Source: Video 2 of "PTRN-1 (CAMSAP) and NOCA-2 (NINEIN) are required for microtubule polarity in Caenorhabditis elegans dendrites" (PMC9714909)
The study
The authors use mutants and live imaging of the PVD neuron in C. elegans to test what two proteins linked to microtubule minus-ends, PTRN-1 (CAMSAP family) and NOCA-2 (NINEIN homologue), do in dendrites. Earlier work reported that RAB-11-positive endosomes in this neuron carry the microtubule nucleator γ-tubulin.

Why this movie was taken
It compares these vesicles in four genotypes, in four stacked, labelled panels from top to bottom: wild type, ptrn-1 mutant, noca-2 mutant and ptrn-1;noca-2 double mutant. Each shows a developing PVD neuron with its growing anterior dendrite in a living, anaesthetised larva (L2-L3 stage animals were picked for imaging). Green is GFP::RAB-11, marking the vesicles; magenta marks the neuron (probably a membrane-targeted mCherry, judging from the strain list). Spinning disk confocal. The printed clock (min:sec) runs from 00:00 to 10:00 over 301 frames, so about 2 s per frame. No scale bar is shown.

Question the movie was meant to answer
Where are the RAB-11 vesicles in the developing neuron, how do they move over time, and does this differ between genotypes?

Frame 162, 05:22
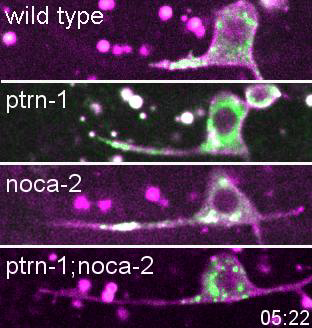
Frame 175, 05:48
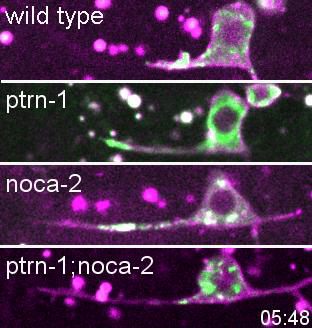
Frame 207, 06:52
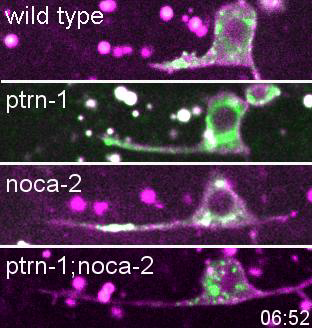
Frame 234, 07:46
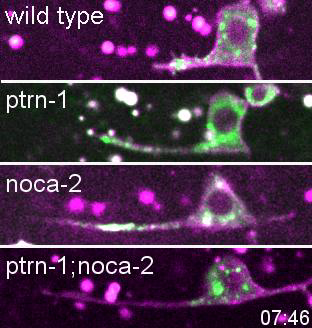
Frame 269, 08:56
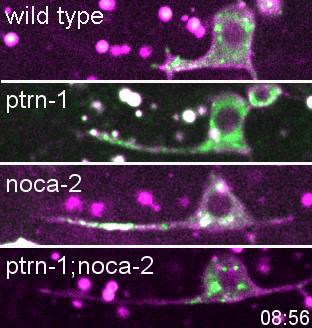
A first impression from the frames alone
The double mutant may assemble its RAB-11 hub in the soma: scattered clumps merge into one mass that spreads and compacts again. Seen: from about 05:22 to 06:34 clumps on the dendrite side multiply and merge into one large mass. It rounds up by about 06:52-07:46, persists, spreads along the nucleus by 09:34 and is rounder again at 10:00. This spread-and-regroup behaviour resembles the wild-type cluster behind the dendrite tip. Established: earlier work places gamma-tubulin on RAB-11 vesicles and has dynein re-gather them; the study's EBP-2 movie shows outward comets in double-mutant dendrites. Inference: with minus-ends toward the soma, the same gathering machinery could focus vesicles there, so the clustering activity is moved rather than lost. A displaced nucleation hub could itself feed plus-end-out microtubules into the dendrite. Focus changes contribute to some clump appearances, and this is one cell.

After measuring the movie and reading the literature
Cell-body vesicle clump was there from the start
In one worm neuron lacking two microtubule-end proteins, a clump of RAB-11 vesicles sits in the cell body for the whole movie, and three of its four largest late changes in apparent size happen when the specimen shifts or its focal plane changes.

What cannot be tested here comes first. There is no z-stack, no gamma-tubulin or EBP-2 image of this cell with RAB-11, and no loss of dynein. Neither the cause of any clustering nor nucleation from the clump can be decided. All numbers below concern one double-mutant neuron.

PVD dendrites normally build inward-growing microtubules from RAB-11 vesicles at the growing tip. The first reader proposed that in ptrn-1;noca-2 the vesicles gather in the cell body after 05:22, merging from scattered clumps, then spreading and compacting.

The mass is real, but it does not assemble in that interval. After registration, a bright clump sits beside the nucleus in 301 of 301 frames. It was already large and elongated at frames 31-115. Fig 3D, which appears to show the same cell, marks the somatic cluster at 0 min.

In the claimed window, 3 of the 4 largest size steps fall within five frames of specimen movement or plane change; by chance about 1.2 would. The count is 3 of 4 at two other cut-offs and 2 of 4 at the highest. Size goes from 108 to 217 px over frames 158-160 as the cell begins a 9-px drift, and falls from 212 to 122 px at 209-210 during another shift. Even after registration, structures outside the cell body look different across all six events, unlike at 32 quiet times. I infer that a different section of a lasting vesicle mass comes into view. The direction of the plane change is unknown.

This does not cover the whole movie. Overall, only 5, 3, 2 and 2 of the 8 largest steps match events at the four cut-offs, about 1.8 expected. Many earlier changes are away from motion and could be real rearrangement, or touching objects joined by the threshold. Genuine remodelling therefore stays open.

Relocation to the cell body is the authors' result: about 80% of 11 double mutants by my bar reading, with growth mainly from the cell body in 22 of 25. Whether this clump nucleates is uncertain: more than half of 23 double mutants show no GIP-2 cluster by my reading. S1 Video's single double-mutant cell has mostly outward comets, without a readable origin. The nearest paper, PMC7375809, already showed a somatic RAB-11 cluster in 71% of 28 kinesin-1 mutants, with comets from one somatic region and outward microtubules. Only the possible somatic remodelling is left as new, in one cell and confounded by motion.

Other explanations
1. Real gathering and dispersal, as at the wild-type tip: about 20% as the main cause of the late cycle. For: early size changes (44-109) and the step at 191 lack motion events; small puncta move; tip clusters cycle between tight and dispersed (PMC7375809); the wild-type cluster here changes with no shift above 2 px. Against: 3 of 4 late steps coincide with motion; early changes partly reflect threshold joining of touching objects, which I did not separate from real fusion.
2. Ordinary somatic recycling endosomes, not a nucleating hub: about 30% for this clump. For: many somatic RAB-11 endosomes lack NOCA-2; the paper scores no GIP-2 cluster in over half of 23 double mutants (my reading of Fig 3G). Against: GIP-2 puncta marked in one double-mutant soma (Fig 3E) and growth mainly from the cell body in 22 of 25 (Fig 2E). RAB-11 and GIP-2 were not imaged together in the double-mutant soma in anything I saw.
3. Bleaching or saturation alone: under 5%; area rises and falls. Saturation does limit measurement.

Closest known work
PMC7375809 (Liang et al. 2020, opened). Same: in unc-116/kinesin-1 mutants RAB-11.1 clusters in the PVD cell body in 71% (n=28), GIP-2 in 64% (n=45), many comets emanate from one region of the soma, and dendrite microtubules are plus-end-out; dynein clusters the MTOC, and tip GIP-2 cycles between tight and dispersed. Differs: kinesin-1 mutant, and GIP-2 clusters there show reduced movement and dispersal. PMC9714909 (source, opened): same genotype and relocation conclusion. Left as new: only possible remodelling of the somatic clump in ptrn-1;noca-2, seen in one cell and confounded by motion. PMC7394546 (fly somatic Golgi; abstract only): different organelle and organism.

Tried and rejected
Registered on magenta; measured largest-object area, aspect ratio, object number, focus scores, four cut-offs, circular-shift null and per-frame area, then counted steps against events. Went against me: whole-movie step coincidence is near chance at three of four cut-offs; focus scores disagree in sign; 288 event without an area step; within-interval drift at 31-115 (214 to 262 px) and 125-156 (192 to 114 px). Rejected: claim that all shape change is motion. No repeated frames. S1 somatic comet origin could not be read (7% of the soma-box pixels saturated). Event frames were chosen from magenta and motion traces in the same movie, with a 5-frame tolerance, so the counts are descriptive, not a formal test.

